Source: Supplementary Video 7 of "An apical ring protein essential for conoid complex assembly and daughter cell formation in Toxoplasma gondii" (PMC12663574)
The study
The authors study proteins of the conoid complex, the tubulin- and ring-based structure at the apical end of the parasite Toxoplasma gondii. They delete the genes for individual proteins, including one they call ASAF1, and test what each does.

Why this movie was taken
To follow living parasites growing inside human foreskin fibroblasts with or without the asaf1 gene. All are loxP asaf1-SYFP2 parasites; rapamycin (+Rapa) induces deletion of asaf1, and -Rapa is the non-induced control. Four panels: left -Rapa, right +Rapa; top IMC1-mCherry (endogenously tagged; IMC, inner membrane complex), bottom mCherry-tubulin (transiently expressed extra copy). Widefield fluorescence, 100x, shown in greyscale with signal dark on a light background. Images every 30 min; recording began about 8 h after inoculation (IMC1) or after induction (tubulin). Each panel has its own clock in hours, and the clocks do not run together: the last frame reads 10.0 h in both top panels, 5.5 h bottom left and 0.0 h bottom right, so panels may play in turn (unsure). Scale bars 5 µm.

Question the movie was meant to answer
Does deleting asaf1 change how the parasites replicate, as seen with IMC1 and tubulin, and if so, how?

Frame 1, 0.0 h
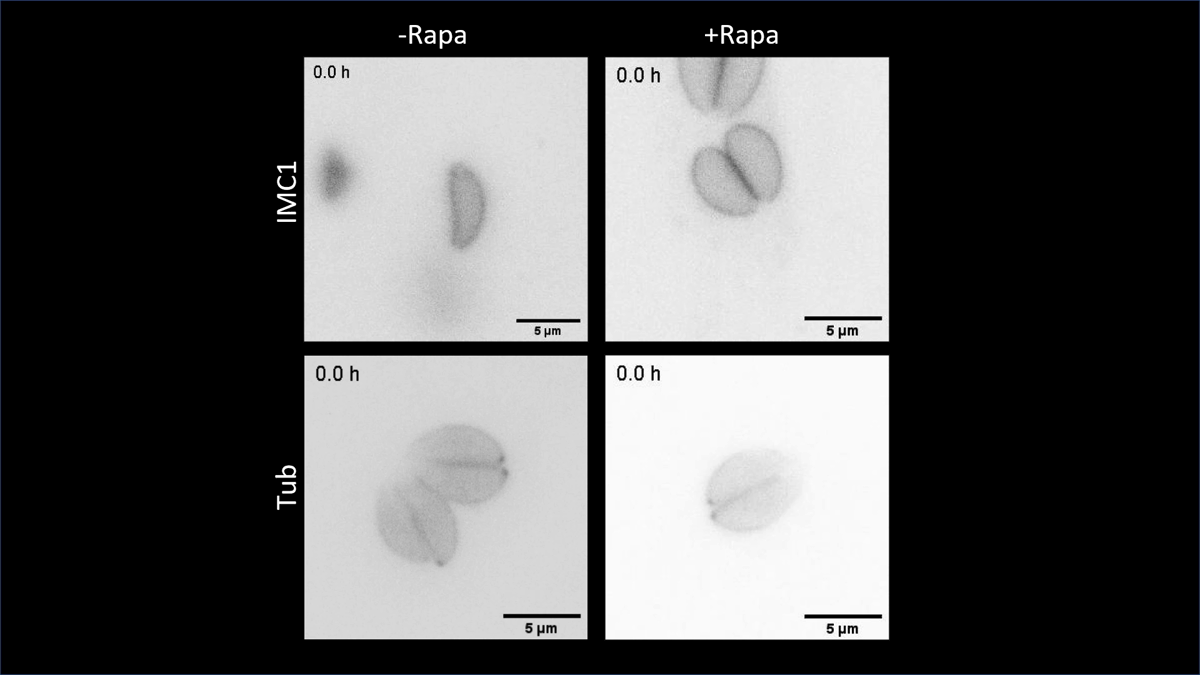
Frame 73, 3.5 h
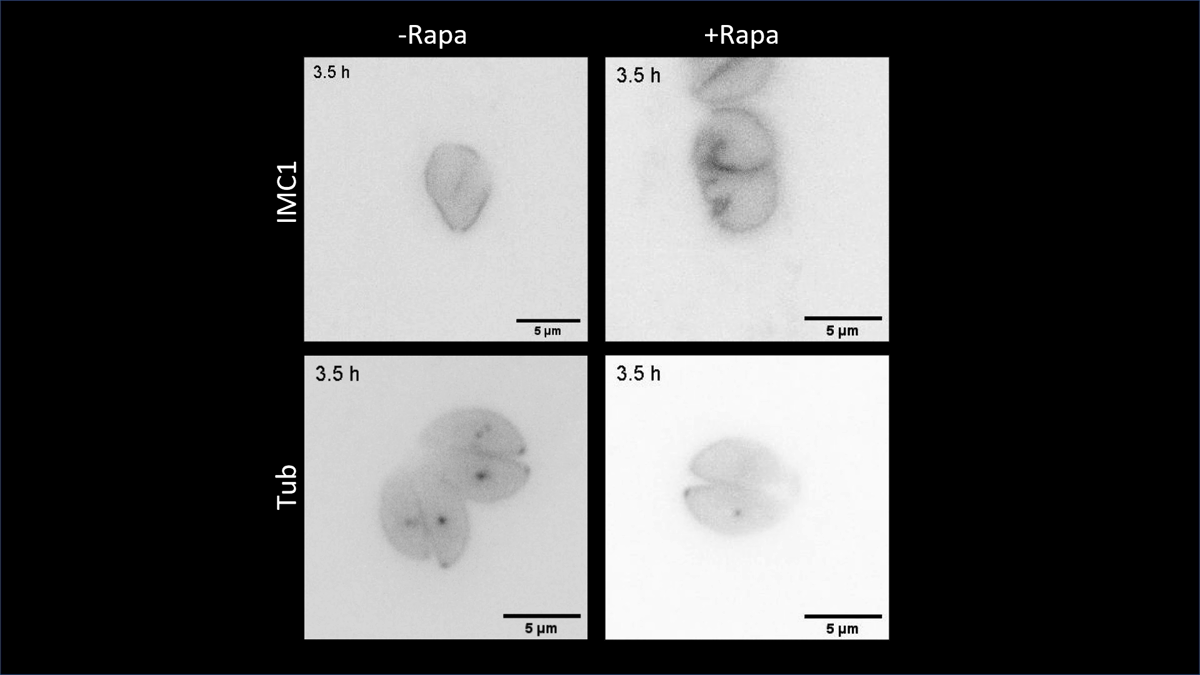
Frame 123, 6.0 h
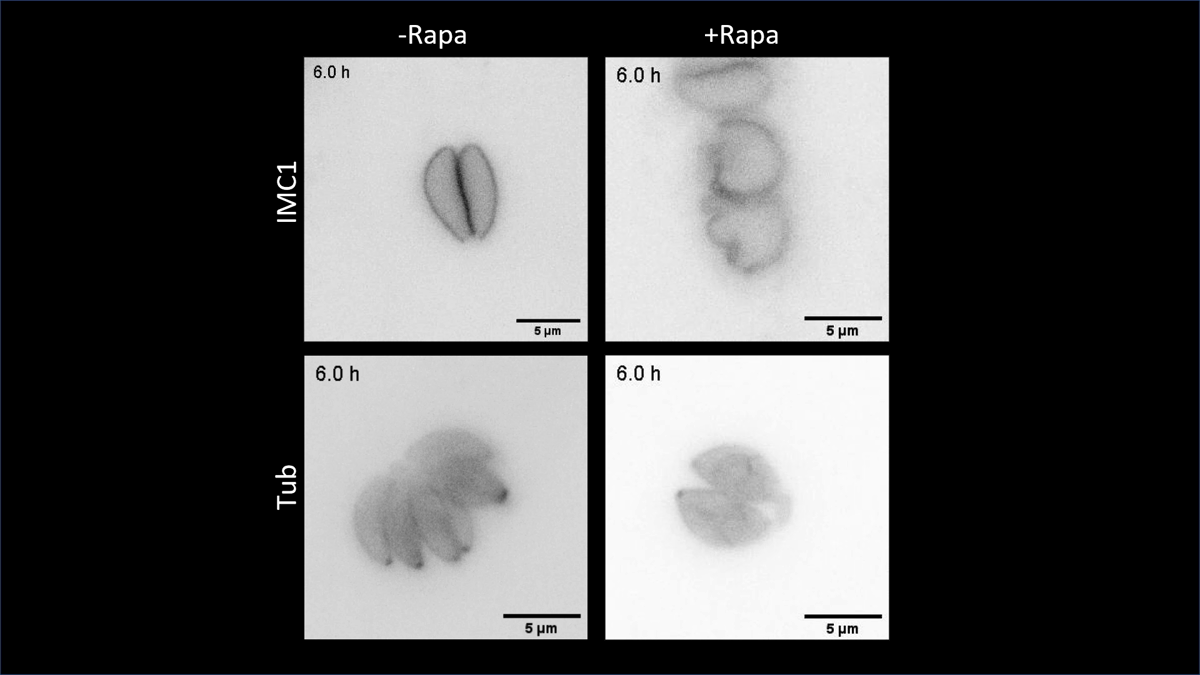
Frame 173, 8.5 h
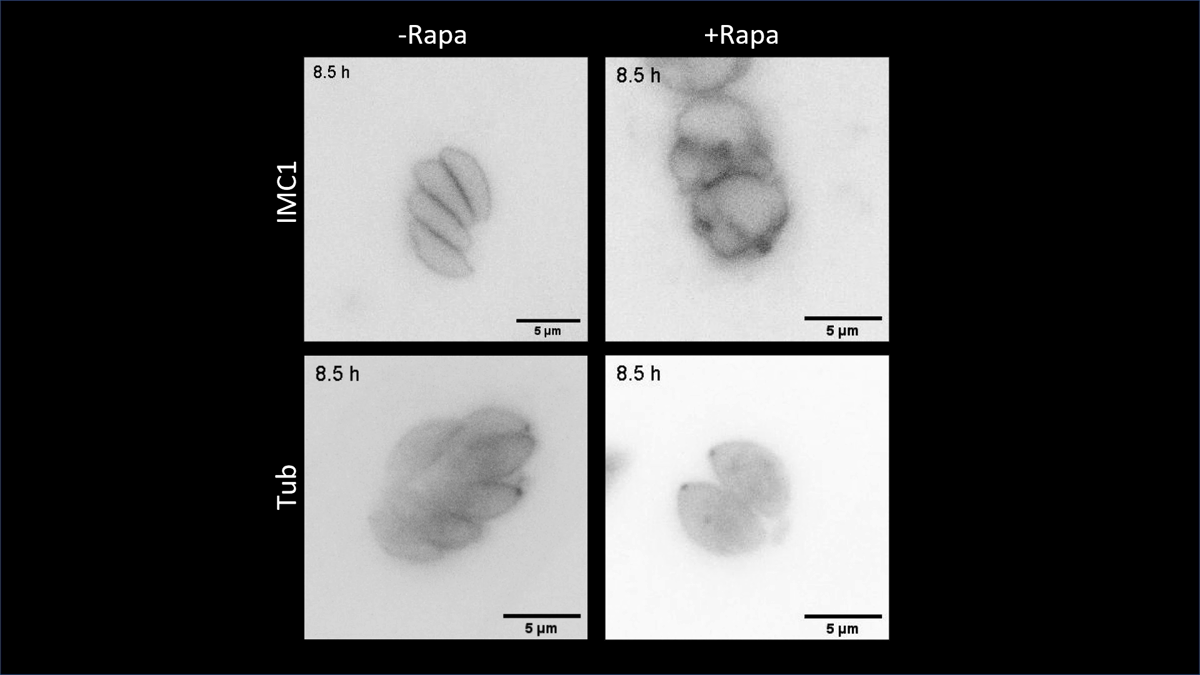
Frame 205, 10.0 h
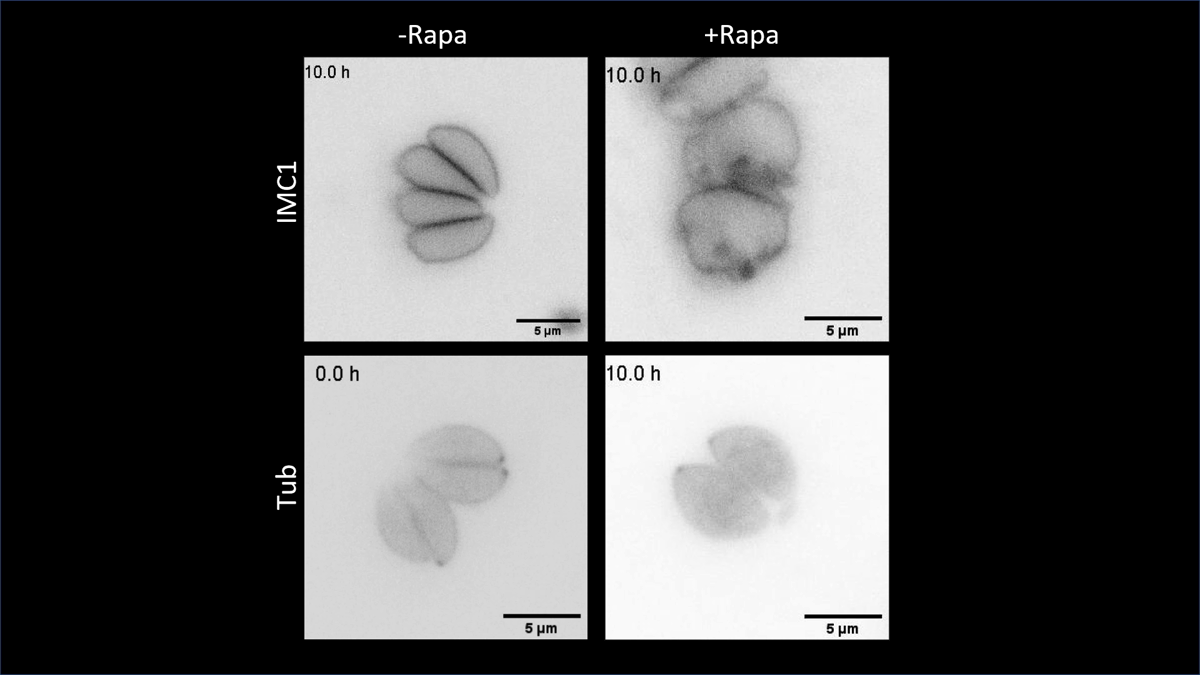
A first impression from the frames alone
No clear IMC1 buds precede any of three control divisions, although disordered IMC1 is plainly visible in induced cells. Seen: tubulin shows budding intermediates for about 3 h, from first foci to emergence. Yet mothers in the control IMC1 vacuole look bud-free one or two time points before each split, and new cells first appear faint. In induced cells the internal IMC1 is dense. Established: IMC1 normally marks internal buds. Inference: slow mCherry maturation or late loading of tagged IMC1 could hide short-lived control buds. Induced cortex may become visible because it lasts long enough to mature and accumulate. The visible induced clumps would then be old cortex, not a snapshot of current budding.

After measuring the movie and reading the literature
Slow red tag probably hides parasite buds
In one group of control Toxoplasma, the red-tagged skeleton protein IMC1 shows no buds before any of three divisions and brightens only after the daughters emerge, whereas yellow-tagged or antibody-stained IMC1 does show buds, so a slow red tag is the likely but untested cause.

Toxoplasma builds two daughters inside each mother, and IMC1 coats those buds before they emerge (established). In the control IMC1-mCherry vacuole that step is not visible before 3 of 3 divisions. This is one vacuole. Adding artificial buds showed that those of about 10% of cortex contrast would have been found in the usable cells: one of two mothers in round 2 and two of four in round 3. The single mother of round 1 was tested separately. Automatic outlines failed in the other mothers, which rest on inspection.

New cells are dim at birth. Total signal is flat or falling into emergence, then rises 2.2- to 2.8-fold, with half-times of 38, 31 and a poorly fitted 56 min.

The cause is untested, because tag maturation was not measured in this parasite. Three lines favour a slow tag. First, the paper's Supplementary Video 1 carries IMC1 on yellow SYFP2 at the same interval; in the one vacuole followed, buds are visible inside mothers at 240 min and signal rises 4.5-fold before it falls at 300 min. Second, antibody staining of the asaf1 strain shows IMC1 buds in uninduced mothers, in Fig. 4a and in all four mothers of one vacuole in Supplementary Fig. 10g. So buds contain IMC1. Third, mCherry takes 52 min in yeast and 45-114 min in E. coli. A yeast-based two-step model reproduces the recovery.

Some results count against a pure tag delay. With 90 min of synthesis the model predicts 17% visible signal half an hour early, which the bud test excludes. With 60 min it predicts only 5%, but then too little signal at emergence (26% against 36-45%). Some maternal remnant or real later loading may add to it. The two movies also differ in strain, z-stack use, bleaching and partial saturation.

The second inference, that induced clumps are old cortex, is not supported. In the one induced vacuole, IMC1 rises in three pulses near 3.0, 7.5 and 12.0 h with a lag like control. Clumps are more likely each round's new IMC1, seen late. Clear replacement was seen once, at 12.0-12.5 h, and the paper prefers membrane folding, so this remains open.

The nearest known case is a yeast histone study; only the instance is new. The paper does not discuss it in the passages and figures read. Practically, since this reporter hides buds in this control, its live failure to show early buds after deletion carries little weight. The paper's conclusion still stands on failed emergence, tubulin, expansion and electron microscopy.

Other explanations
(a) IMC1 added mainly after emergence, 10%. For: GAP40-YFP keeps rising for about 2 h after emergence (PMC4134349); the short-window model leaves room for some later loading. Against: IMC1-SYFP2 peaks by 270 min then falls; antibody shows buds. (b) Focus or sampling misses buds, 5%. For: SYFP2 was a z-stack, mCherry an autofocus channel. Against: 3 of 3 rounds, sharp cortex, tubulin buds seen at the same interval. (c) Rescaling or compression, 2%: background steady; faint added buds recovered in usable cells. (d) C-terminal processing of IMC1 removing the tag, 2%: reported late in daughters, so would dim rather than brighten them. (e) Recycling of maternal IMC1: may contribute, but does not raise the total x2.2-2.8. CLUMPS: new product of each round, about 65%; persisting old cortex or cortical folds as main source, about 25% (the paper favours folding from the mature cell).

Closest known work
Nearest: PMC8938947 (opened), yeast: mRFP1-histone seems to rise in G1 because tag made earlier is still maturing, while sfGFP does not; mCherry 52 min. Same logic; what is left as new is only the case: in Toxoplasma it can hide a whole structure (IMC1 buds). PMC3796512 (opened): slow two-step mCherry, mean 69 min, E. coli. PMC4134349 (opened): Toxoplasma GAP40-YFP and IMC1; IMC1 joins buds after GAP40; GAP40-YFP rises to 2 h after emergence; slow tags not discussed in passages read. PMC13175489 (opened): by antibody IMC1 loads on buds later than IMC3/6/10. PMC2924399 (abstract only): MORN1 null parasites keep budding without cytokinesis.

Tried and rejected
Hidden buds by contrast stretching and filtering: none found. Automatic bud test in every mother: failed outlines in about half of rounds 2-3 and in the single mother; only the 6 valid readings are used. One-step 30 min maturation: 14-31% visible half an hour early, excluded by the usable cells; two-step with 90 min synthesis (17%) likewise. Whole-panel sums of the induced vacuole merged with a neighbour; bounded boxes used. First Video 1 box included a dividing neighbour; masked in a check. Fixed box on that neighbour moves on and off the cell and is not used. Three searches for a Toxoplasma report of slow IMC1 tags: none found.

